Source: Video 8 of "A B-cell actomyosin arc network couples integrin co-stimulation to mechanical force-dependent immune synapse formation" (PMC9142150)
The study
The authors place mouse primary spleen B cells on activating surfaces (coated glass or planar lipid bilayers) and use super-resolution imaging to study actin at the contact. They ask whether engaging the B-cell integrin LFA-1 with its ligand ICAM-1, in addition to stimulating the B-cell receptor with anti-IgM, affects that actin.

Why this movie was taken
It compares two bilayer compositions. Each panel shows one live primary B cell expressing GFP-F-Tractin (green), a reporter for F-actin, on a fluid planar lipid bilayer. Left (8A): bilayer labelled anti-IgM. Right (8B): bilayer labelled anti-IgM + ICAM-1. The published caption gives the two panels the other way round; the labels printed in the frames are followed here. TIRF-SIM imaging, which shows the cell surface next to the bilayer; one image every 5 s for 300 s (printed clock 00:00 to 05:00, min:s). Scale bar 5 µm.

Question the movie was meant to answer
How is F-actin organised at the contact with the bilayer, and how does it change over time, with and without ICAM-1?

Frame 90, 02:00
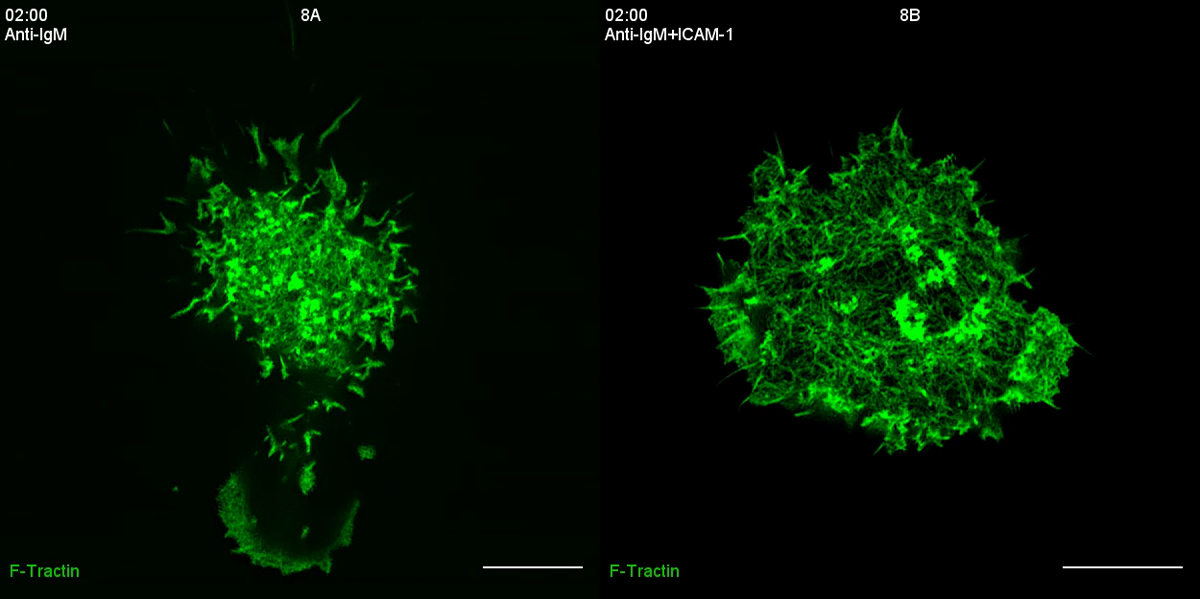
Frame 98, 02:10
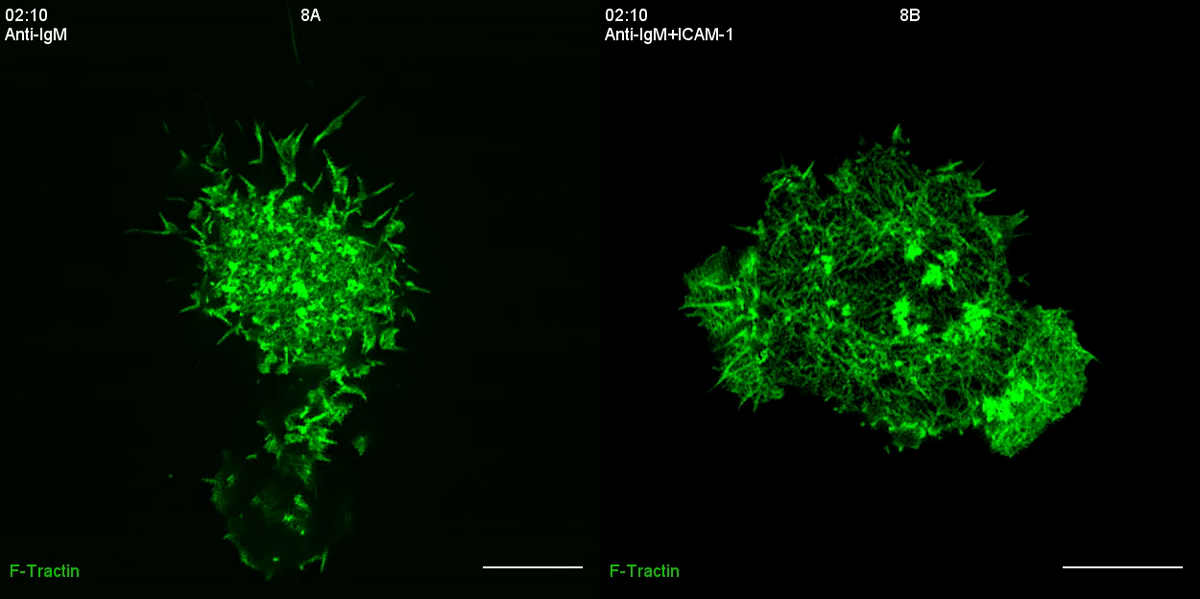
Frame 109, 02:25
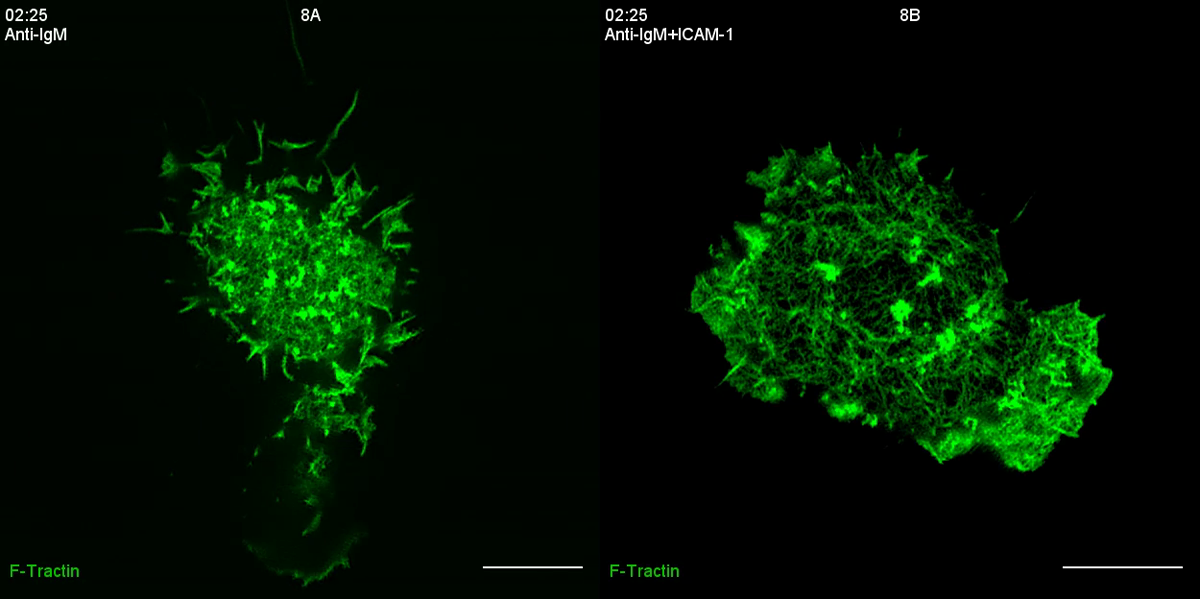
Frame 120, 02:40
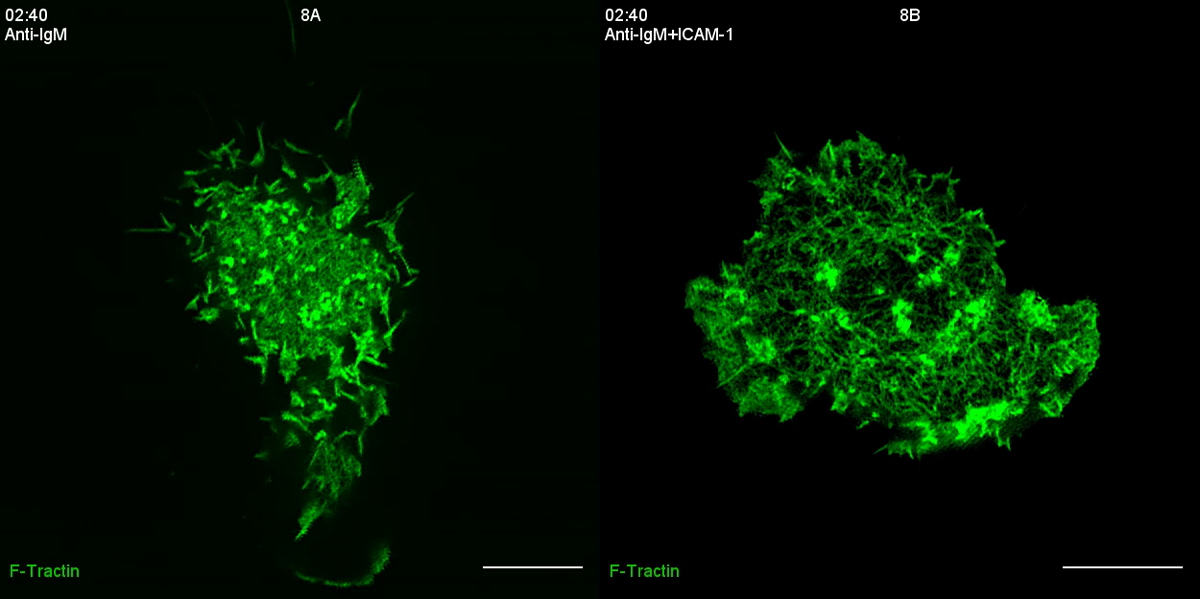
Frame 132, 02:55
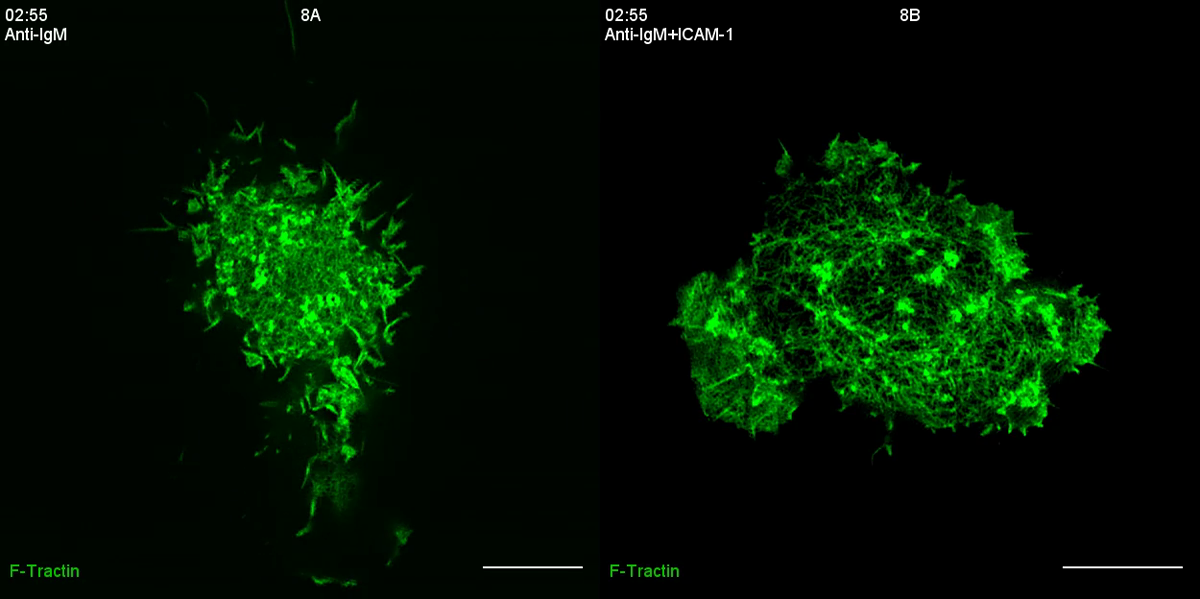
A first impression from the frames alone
Dense actin appears to travel sideways around the edge, in the same direction twice. The notes treat lobes as local bursts that shift. Two episodes look like one sequence moving around the edge. In the first, a right lobe at 02:00 becomes a lower-right clump at 02:10-02:15, a lower-right and bottom sheet at 02:25-02:30, and a dense bottom band at 02:40, with clumps in the left lobe by 02:55. In the second, the right flank is dense at 04:15, the lower right at 04:25, the bottom at 04:40 and the lower left at 04:50-04:55. Both run clockwise as displayed, about two minutes apart. Judged against the scale bar, the second shifts roughly 9 µm in about 30 s, far faster than the inward flow. A travelling excitable wave of actin nucleation could do this and would explain why clumps precede sheets in some places and follow them in others. Independent bursts seen in a chance order remain a real alternative.

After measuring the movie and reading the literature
Edge actin shifts sideways briefly, both ways
In one B cell, some dense actin patches at the edge shift sideways for a few micrometres (7 of 22, in both directions, while 15 stay put), but the claimed repeated clockwise circuit is not shown: one run stops and turns back, and the order of the other is no clearer than chance would give.

What is not shown comes first. A repeated clockwise wave needs bursts in sequence beyond chance, one direction, a second cell, and a nucleator marker. The sequence test did not beat chance (longest chain either way p 0.14-0.88), though it is weak: planted chains were barely detected (p 0.08). Direction over the whole movie is zero within error. The last two cannot be tested here.

The movie shows a B cell pushing out actin-rich sheets; it has 61 distinct images of one cell. I plotted actin in the outer 2 µm against angle and time. Of 22 bright patches, 15 stayed in place, 5 drifted counter-clockwise, all before 02:00, and 2 drifted clockwise, both later. So the reader saw real sideways shifts but in the later part only, and the earlier part runs the other way.

The first episode is not a circuit. A right-flank sheet spreads about 4 µm clockwise, then its bright centre returns from 58° to 37° by 02:55. The bottom is near its dimmest meanwhile, and the left clumps were already there.

The second episode does have the stated order: patches at about 30, 56, 86 and 130° over about 25 s, each nearly stationary. A similar three-patch order occurs at 93-108 s. Actin texture does not move sideways (medians 0-0.15 µm/min), so patches are not carried along; that they are new assembly is inferred, since ruffles lifting in the TIRF field also change brightness.

Some results favour coupling. Neighbours 30° apart lag clockwise more than shuffled records (p 0.003, about 0.02 after six tests), and clockwise successions exceed chance at two of three thresholds; but 60° neighbours show nothing. Local sideways movement exceeds chance in a 2 µm band, not in 1 or 3 µm bands.

Six F-actin panels on glass show no excess, 0 of 6, but their edges hardly move, so they are weak controls.

My reading is bursts at mostly fixed sites with occasional short-range spread. Chance order and a short excitable wave remain open.

The passages and figures examined in the paper report arcs and inward flow, not edge waves; its fixed ICAM-1 bilayer cells also have lobed rims. Protrusions travelling along the perimeter are well known (PMC3914813). What is left as new is the setting, in one cell.

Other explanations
1. Travelling excitable edge wave, about 0.15. For: episode 2 order, the 93-108 s run, 30° clockwise lag, no material flow. Against: chain order p 0.07-0.63 clockwise, 0.14-0.88 either way; 5 of 7 drifting patches go the other way; speeds differ threefold (8 and 25 µm/min); episode 1 reverses.
2. Independent bursts in chance order, about 0.2. For: chain test null, 15 of 22 stationary. Against: neighbour lag and continuous advance of the episode 1 front.
3. Sideways transport or rotation of actin, below 0.05: tangential medians 0-0.15 µm/min.
4. Ruffles lifting and settling in the TIRF field: likely contributor to brightness; blurred, fringed sheets at frames 210-222. Not separable without a membrane marker.
5. Bleaching, saturation, splicing: unlikely; mean falls 81 to 75, 0.5% of pixels at 250 or more, steps regular.

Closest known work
Nearest opened: PMC3914813 (passages). It states that protrusions travelling along the cell perimeter are known, cites lateral membrane waves in a variety of spreading cells (Döbereiner 2006) and bulges travelling sideways in different directions (Machacek & Danuser), and models excitable lamellipodia. Same: short lateral travel in either direction. Differs: general model, not a B-cell synapse. Left as new: only the setting, one B cell on an ICAM-1 bilayer.
PMC12936205 (passages): actin waves moving outward in T-cell synapses by TIRF-SIM. Differs: radial, T cells.
PMC10705906 (passages): WAVE2 and Arp2/3 at the B-cell peripheral ring; passages read report no lateral waves.
Abstracts only: PMC10332813, PMC5762918, PMC11378572. No record found of circumferential waves at a B-cell synapse, but the search covers open titles and abstracts only.

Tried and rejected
Fourier direction test: null. Gradient direction test: opposite signs before and after 02:00, cancelling. Band and centre variants: local excess survives centre shifts, not band width. Burst-chain test against shuffled times: not above chance; low power on planted chains. Neighbour-lag test: positive at 30° clockwise, null at 60°. Tangential flow: none. Episode 1 to left lobe link: rejected, simultaneous. Fixed two-minute repeat: not supported. My earlier claim of travel "either way" equally is narrowed: drift counts are 5 counter-clockwise and 2 clockwise. Cannot be run here: nucleator reporter, faster imaging, inhibitor, second cell in this condition.

